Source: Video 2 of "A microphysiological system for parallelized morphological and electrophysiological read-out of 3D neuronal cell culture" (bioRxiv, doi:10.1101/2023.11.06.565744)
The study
The authors build microfluidic microelectrode arrays in which neurons are cultured in two adjacent compartments linked by narrow tunnels. The main device is made of epoxy photoresist and holds 3D hydrogel cultures of primary mouse hippocampal neurons.

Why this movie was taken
It is a supporting time-lapse of living neurons in this kind of layout. Unlike the main device, this one is PDMS on glass with similar dimensions (in the main device, tunnels are 200 µm long with a 40 µm pitch and channels are 400 µm wide). The neurons are in 2D so they can be imaged without any label: there is no fluorescent marker, and grey levels are not a reporter. It is a single view, with the cells in the left compartment at the start; the horizontally striped bands are probably the tunnel regions. Filming lasts about two days; a clock is printed at upper right, but its units are not stated (probably days:hours). There is no scale bar. The neuron source for this movie is not stated separately. No drug treatment is mentioned.

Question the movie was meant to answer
How do the neurons and their neurites behave over time in a device with compartments and tunnels?

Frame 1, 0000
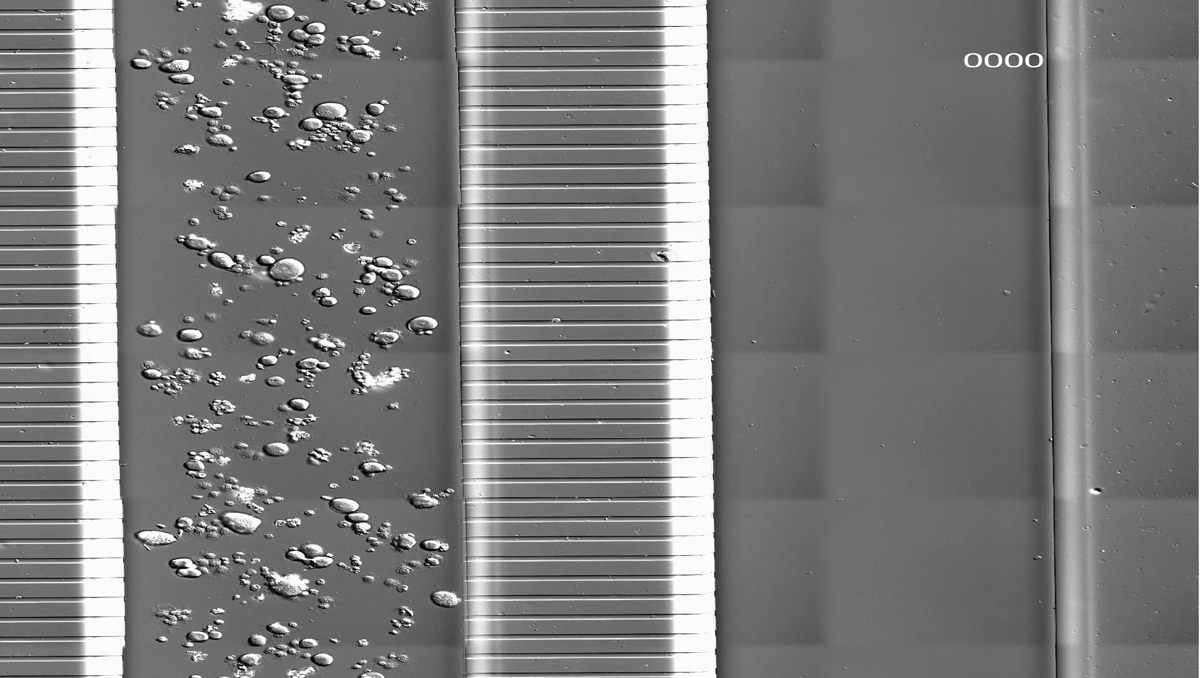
The system is a population of dissociated neurons, just beginning to rebuild the processes that tissue dissociation usually shears off. A neuron normally does this by attaching, pushing out actin-rich growth cones and extending microtubule-filled neurites behind them, one of which typically becomes the axon. The tunnels are presumably too tight for somata to pass easily but open to growth cones, so they should sort axons from cell bodies. The experiment asks whether neurites grow out, find the tunnels and reach the neighbouring compartment.

At clock zero the neurons are still at the starting line. Their somata are rounded or oval, singly or in small clumps, with almost no processes visible, as expected soon after plating; the picture is probably stretched along the tunnel axis, so many ovals may be round cells. The large, smooth, sharply outlined cells are probably intact neurons; the small granular clusters among them could be glia, blood cells, dying cells or fragments, which cannot be told apart without a label. If the dimensions match the main device, the largest somata are roughly 25-45 µm long, large for hippocampal neurons and closer to sensory ganglion neurons (17-38 µm in mouse, PMC13592802), though the source remains a guess. No neurite is discernible in the tunnels, and the far compartment holds no obvious cells, so any process appearing there later should be new growth.

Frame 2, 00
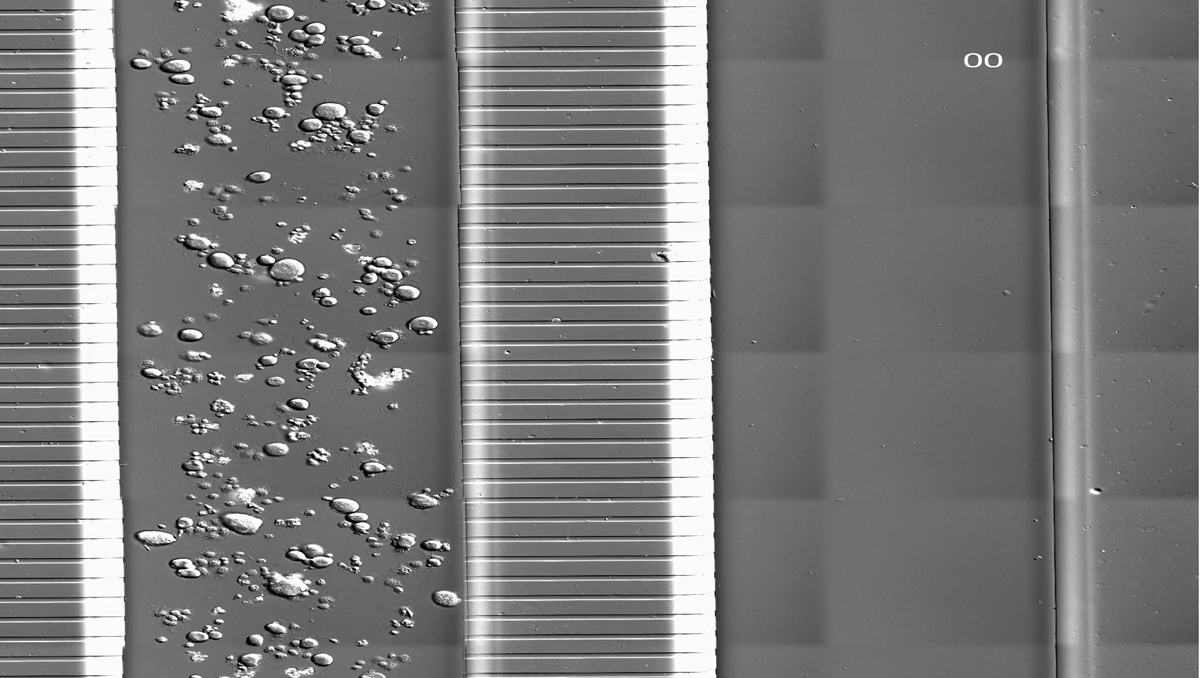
The neurons are starting to sprout while most still look freshly attached. The large somata keep their rounded outlines and their places beside the same neighbours, which suggests they have settled on the substrate rather than drifting. Around a cluster of large somata in the upper part of the compartment, a few hair-thin threads now lie on the floor where almost none were visible before, probably the first filopodia or neurites. Small cells and granular clusters shift or change outline slightly, and many carry a fuzzy fringe that was already present at the start. That fringe could be actin-driven lamellipodia of spreading glia or early neurons, or blebbing from dying cells; without a label I cannot separate these.

A spike at the edge of the bright clump near the tunnel side may be a similar early protrusion, but it is isolated and its cell type is unclear. No process is visible entering the tunnels, and the far compartment is still empty of cells. The frames are about 15 minutes apart by the clock, so this response begins very soon after filming starts, although the time since plating is unknown.

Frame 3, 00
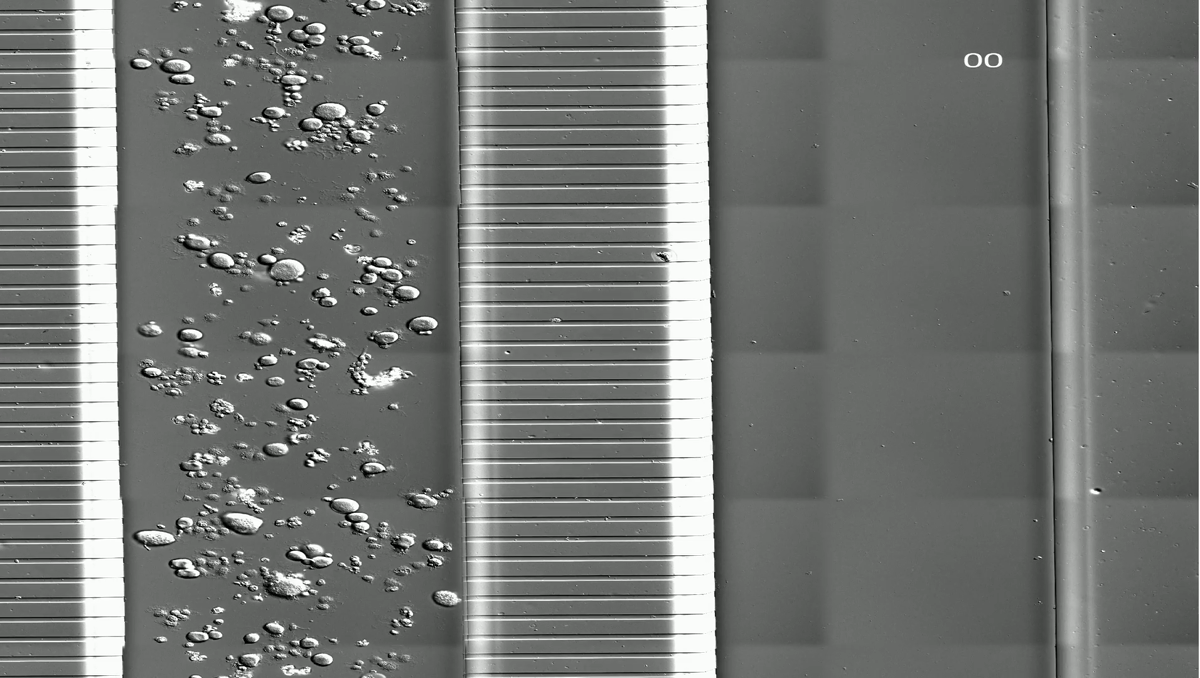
The large neurons are already regrowing processes, only about half an hour into filming. A fine, branching fringe now spreads over the floor around the cluster of large somata in the upper part of the compartment, and short spikes stand out from the largest of them. Such rapid sprouting fits neurons that had already attached and only needed to push actin-driven growth cones outward; which soma owns each thread cannot be traced.

The small cells are adhering and spreading at the same time. Several between the large somata look flatter and lower in contrast, with wider ragged fringes and short, hair-thin projections. Flattening with thin projections favours living cells pushing lamellipodia and filopodia over the substrate, and weakens the blebbing explanation for these cells, though not for the compact granular clusters. They are probably glia or other non-neuronal cells, but small neurons remain possible.

The spike on the bright clump persists, so it is a real structure, but it has not clearly lengthened. Many other large somata still have smooth, bare outlines. No process is visible entering the tunnels, and no cells have appeared in the far compartment.

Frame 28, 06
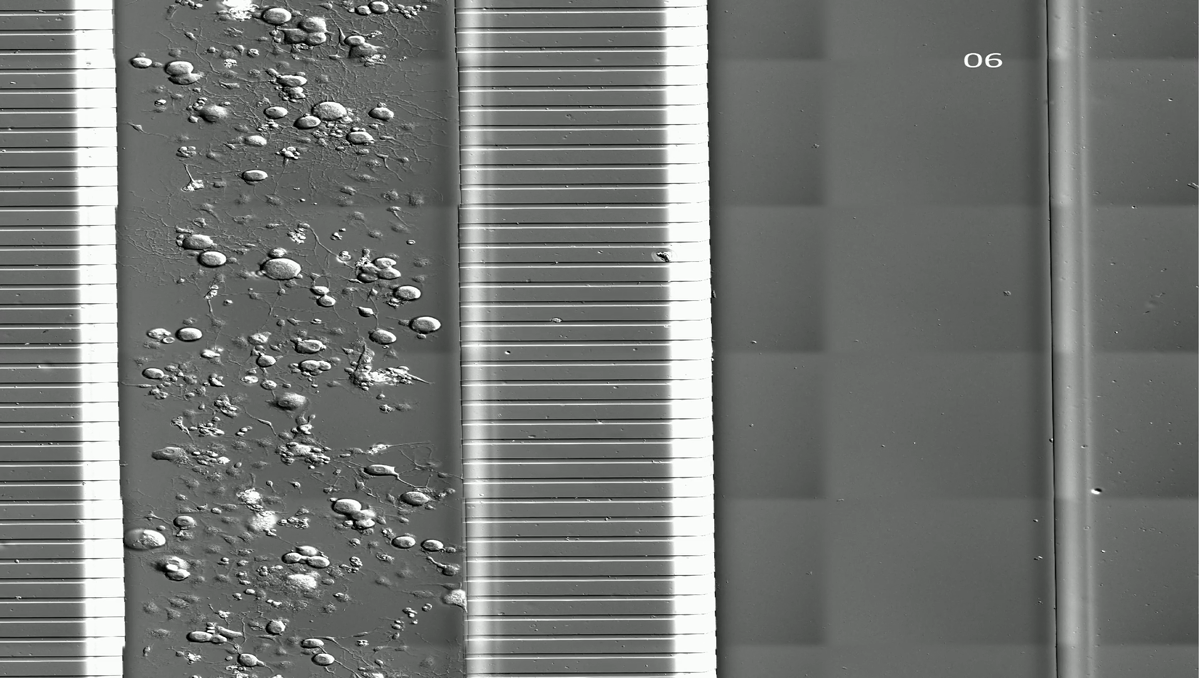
The neurons are regrowing neurites quickly, while some large cells are dying. A fine, branched mesh already surrounds several large somata in the upper part of the compartment by about clock 02; it extends widely by 06, reaching close to both walls. Neurons in the lower part start later: an oval neuron near the tunnel side has extended a long, curved process almost to the tunnel wall. Growth probably rests on actin-driven growth cones with microtubules filling in behind. The spiky clump now carries a tapered, spindle-like extension, so its spike was an early protrusion, though the cell type is unclear.

One of the largest cells swelled and rounded, then around clock 03 abruptly lost its smooth boundary and became a granular remnant; another near the opposite wall swelled and turned partly granular later. Swelling before rupture suggests membrane failure, perhaps from dissociation damage. Small cells flattened further.

No process is discernible inside the tunnels, and the far compartment remains empty. The clock counts hours, with about four frames to each.

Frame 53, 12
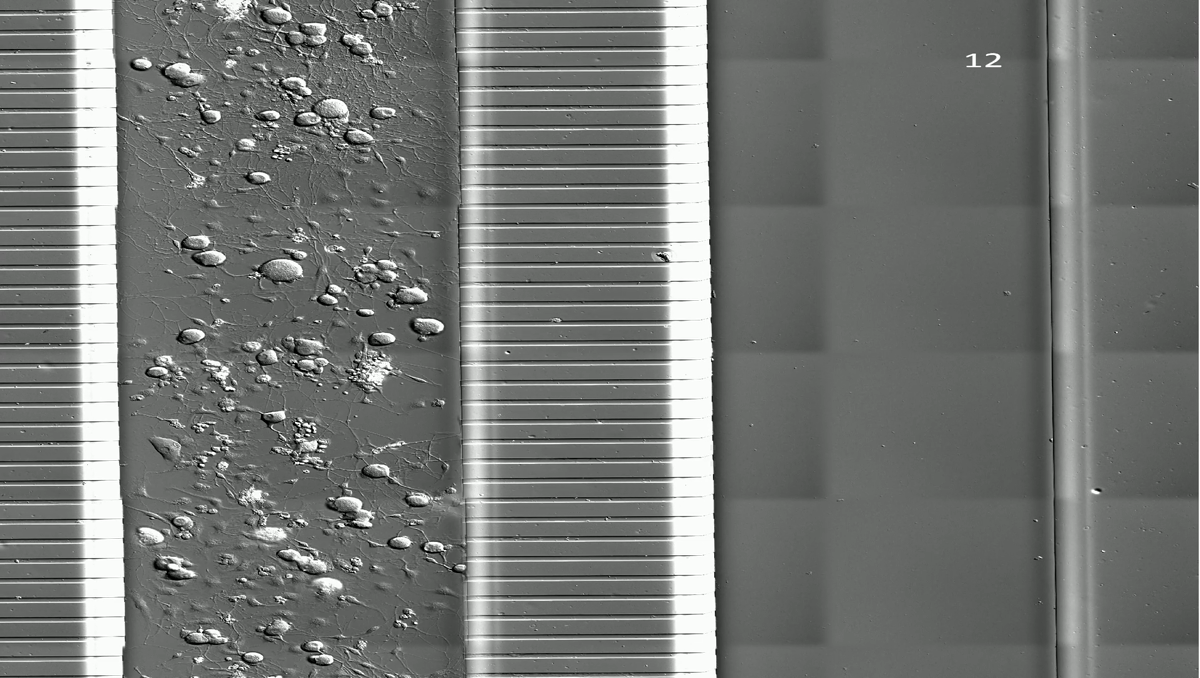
The neurons have moved from first sprouting to building a compartment-wide neurite network, and the first processes have entered the tunnels. Long, thin, branching processes now cross formerly bare gaps and reach both side walls. Their steady extension fits growth cones exploring the adhesive surface in all directions rather than steering toward the tunnels, so entry probably depends on meeting an opening. Beside the neurite-rich upper part of the compartment, new textured threads lie inside several narrow tunnels by 12, some part-way along, after entry that probably began around 08-10.

One large, blurred-edged soma near the middle of the compartment shifted, shrank in outline and became angular, with processes leaving its corners. This suggests a live neuron held under tension by adherent neurites; if I counted it among the dying cells, that was wrong. A flat, angular cell near the opposite wall has a visible nucleus, which favours a spread, living cell over a collapsed one.

The spiky clump lost its tapered extension and gathered into a rounder granular mass, perhaps as neighbouring cells pulled debris together. The far compartment remains empty.

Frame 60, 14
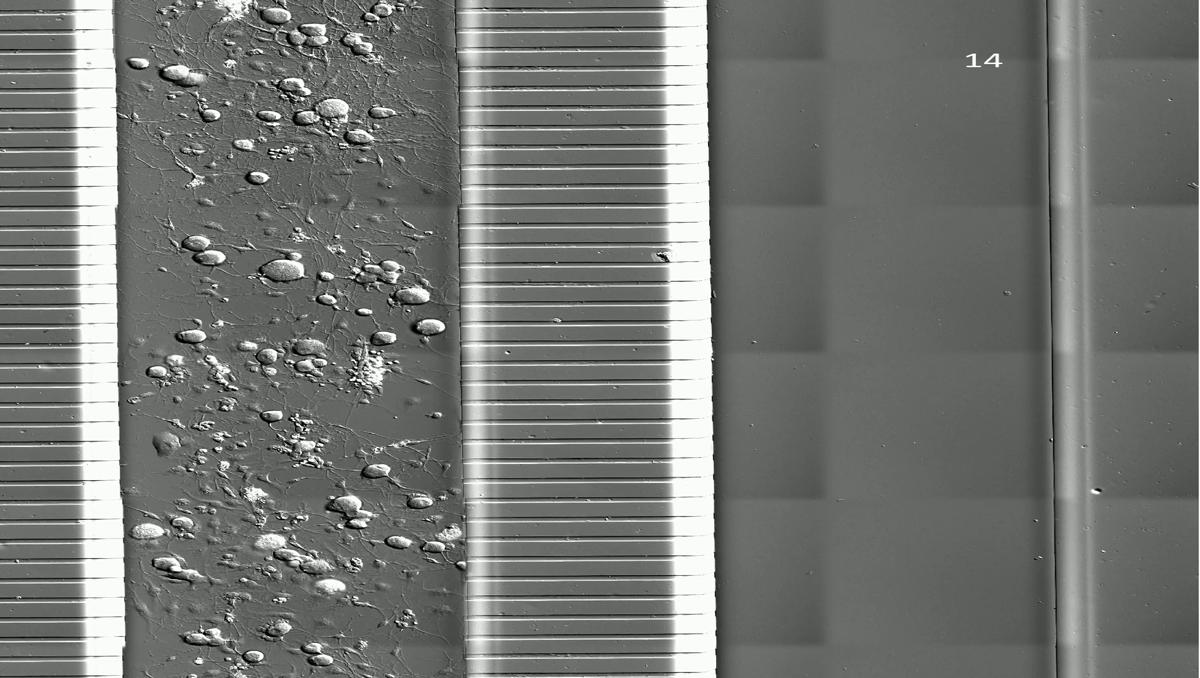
The first neurite has just crossed the tunnels. At clock 14 short, fine fragments of process appear just beyond a tunnel exit in the upper part of the empty compartment, opposite the densest part of the source network. Textured threads lie further along neighbouring tunnels than before, so others are following. In the source compartment the network is consolidating more than expanding: the mesh fills in around the somata, and most neurons hold their places, presumably anchored by their processes. One small soma in the middle separates from the neuron it was touching and moves about a cell's width away, roughly along the neighbouring processes; neurite tension is a likely cause, though active migration of a small non-neuronal cell would look similar.

The flat, angular cell near the opposite wall loses its sharp corners and becomes a dimmer, rounded patch. Its nucleus could be seen during the change, so this is probably a reshaping of a spread cell; collapse is possible but not shown. A granular body now sits beside the tunnel wall; its blurred, shifting outline suggests a loosely held dying cell or debris carried there.

The far compartment still has no obvious cell bodies.

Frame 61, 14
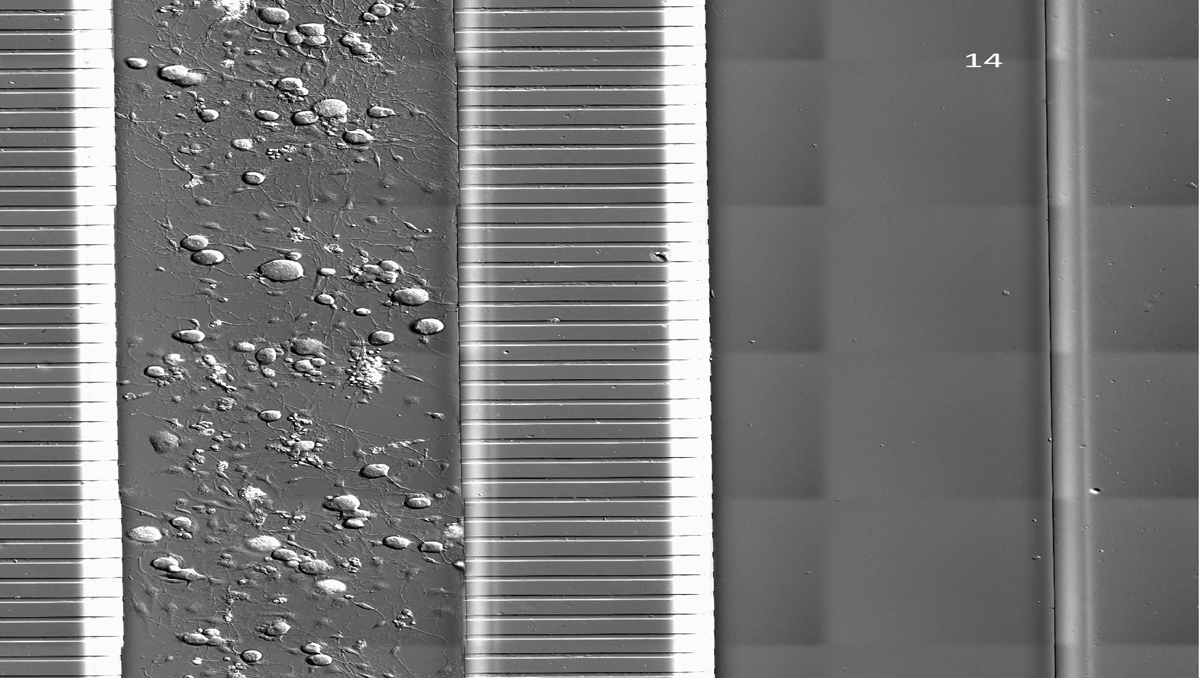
The newly emerged neurite is growing into the far compartment. Within this quarter-hour, the scattered fragments beyond the upper tunnel exit become a short, continuous, curved process, as expected of a growth cone leaving confinement and turning on open floor. Irregular threads inside several upper tunnels show that more are on the way.

In the source compartment the network stays connected, and nearly all large somata keep their positions, as expected of cells anchored by adherent processes; the whole field shifts slightly here, so very small movements are not evidence of pulling. Beside the spiky clump, a spindle-shaped cell body sits closer to the clump than before, while a thin process still runs from it to the tunnel wall. A bipolar cell moving its soma along an existing process would look like this, perhaps a glial cell using a neurite as a track, though tension from the clump could also pull it back. A small granular body near the wall becomes lumpier, consistent with dying material or debris being moved.

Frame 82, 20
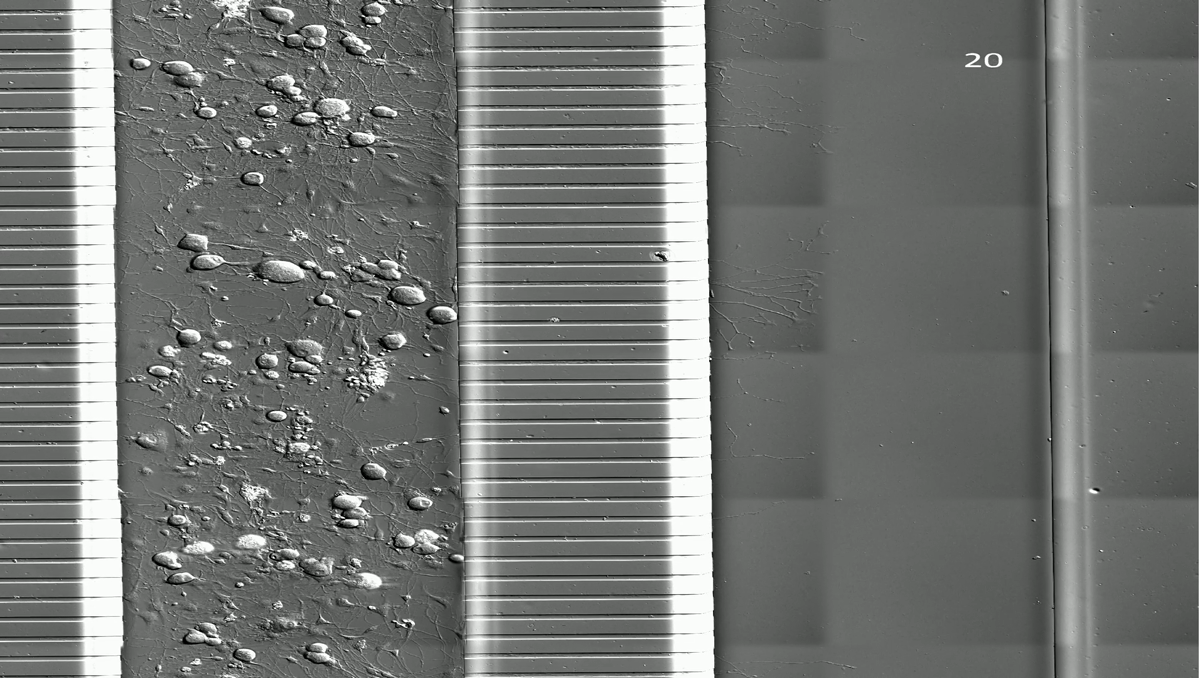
More neurites have crossed the tunnels, and the far compartment is being innervated. The pioneer at the upper exit lengthens, and from about clock 15-16 further processes emerge at other exits, including those level with the large neurons in the middle of the source compartment. These advance steadily and form a branching fan by clock 20. If dimensions match the main device, the leading tips move roughly 25-35 µm per hour, plausible for axons driven by growth cones.

No somata accompany them, fitting the tunnels' role as an axon filter. Spreading at the exits suggests growth cones branch or separate once the walls stop guiding them.

In the source compartment, one large neuron shifts up to the tunnel wall, while a bright granular body there moves back against nearby neurons. Neurite tension could explain both. The flat cell near the opposite wall regains angular edges, then begins to draw in around a clear nucleus by clock 20, so it was spread and alive, not collapsed.

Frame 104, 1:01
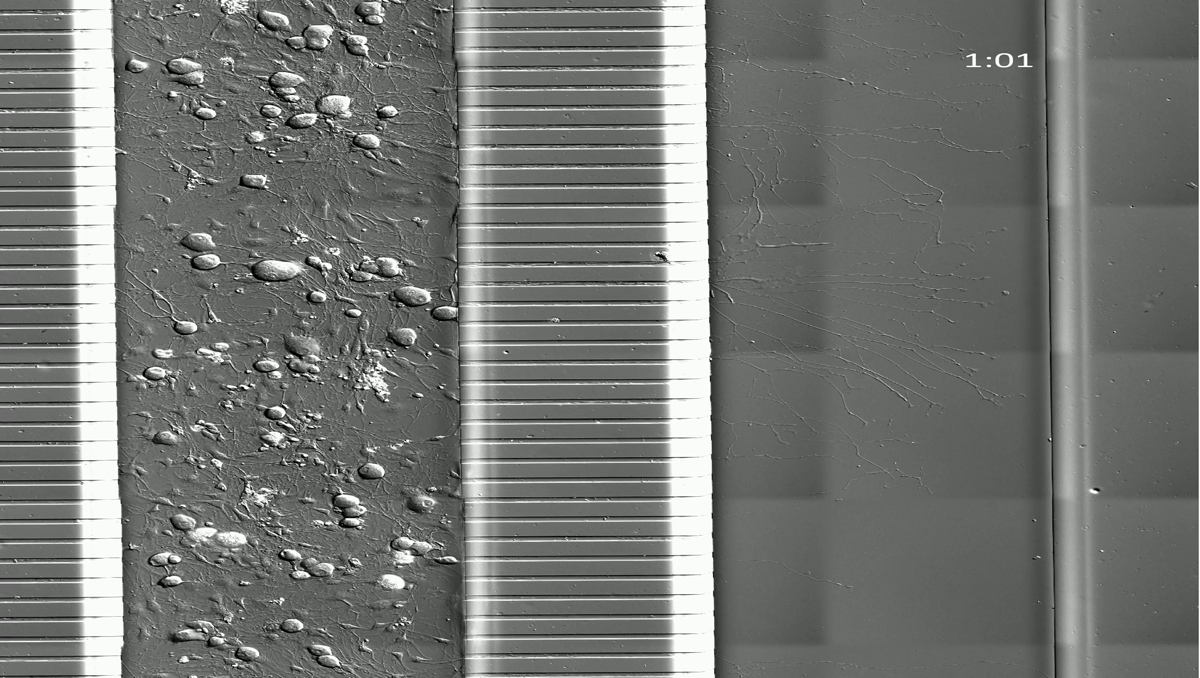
The axons are now colonising the far compartment, and one of the upper ones has just reached the foot of its far wall at 1:01. The middle fan advances steadily over about five hours and still falls short of the wall, while sister branches diverge, as expected of growth cones pulling forward and splitting on an open adhesive surface. More exits above and below contribute, but no somata follow. The leading tips keep a nearly constant pace, roughly 25-35 µm per hour depending on which device dimension sets the scale. The clock's change from 23 to 1:00 shows that it counts days:hours.

Behind the tips, some processes near the upper exits thicken into cable-like strands, probably by axons bundling together. Looping strands in the source compartment also thicken, and the neuron they reach shifts toward them, supporting neurite tension.

One large neuron near the tunnel wall loses its smooth outline around clock 21-22 and flattens, but its nucleus and nucleolus stay sharply visible, so it is probably spreading rather than dying. The flat cell near the opposite wall does the reverse and draws up into a compact oval soma by 22.

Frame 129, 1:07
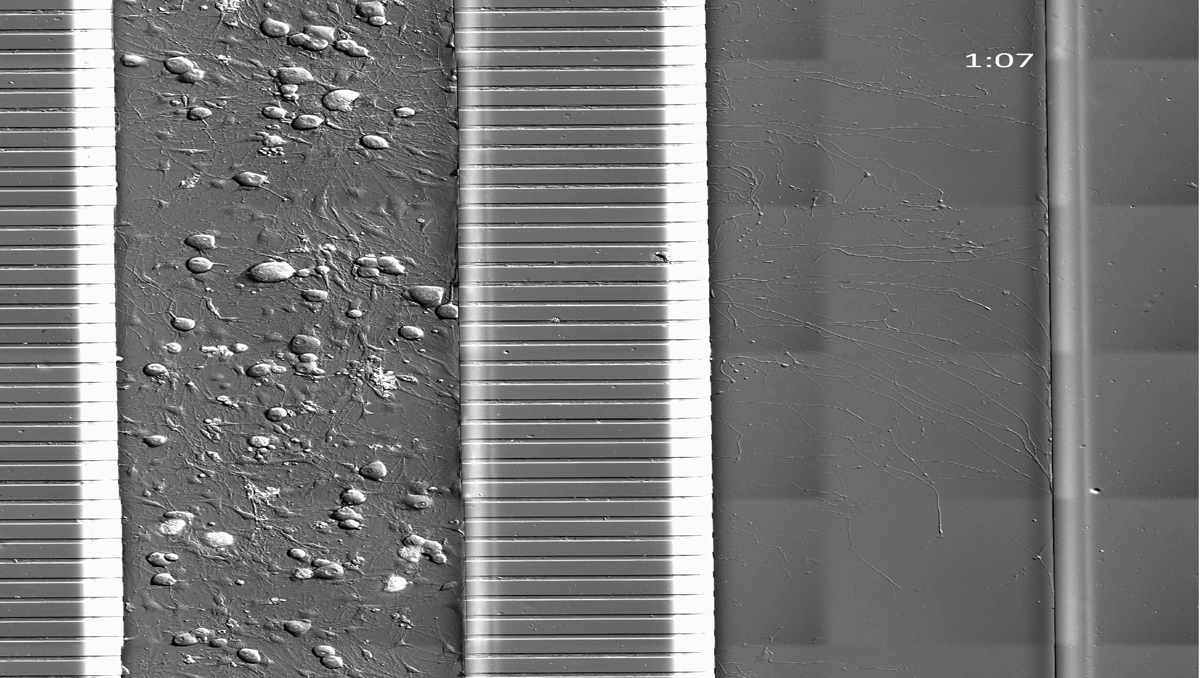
The axons have now spanned the far compartment, and the system is shifting from crossing open floor to responding to a barrier. Middle-fan axons reach the far wall one after another from about 1:02 to 1:05, joining an upper axon that arrived first, and by 1:07 many curve along its foot, with no growth visible beyond it. Their growth cones probably follow the edge by contact guidance, since the vertical face offers them no easy route onward.

Second-wave growth is faster than the pioneers in one place: a thick process with broad, sheet-like tips sweeps along the upper middle at roughly 40-60 µm per hour, reaching the wall region by about 1:06. It may be a bundle of followers using existing axons as tracks. Elsewhere progress is uneven: a lower branch splits, one arm running on to the wall while the other, with a distinct tip, hardly lengthens after about 1:03. Some upper branches stall or rearrange. Growth cones commonly pause this way.

In the source compartment, one of two bright granular bodies moves off its partner and against a smooth oval neuron, which is bent into a crescent but keeps its outline. Another large neuron flattens against its neighbour at the tunnel wall, consistent with tension from anchored neurites.

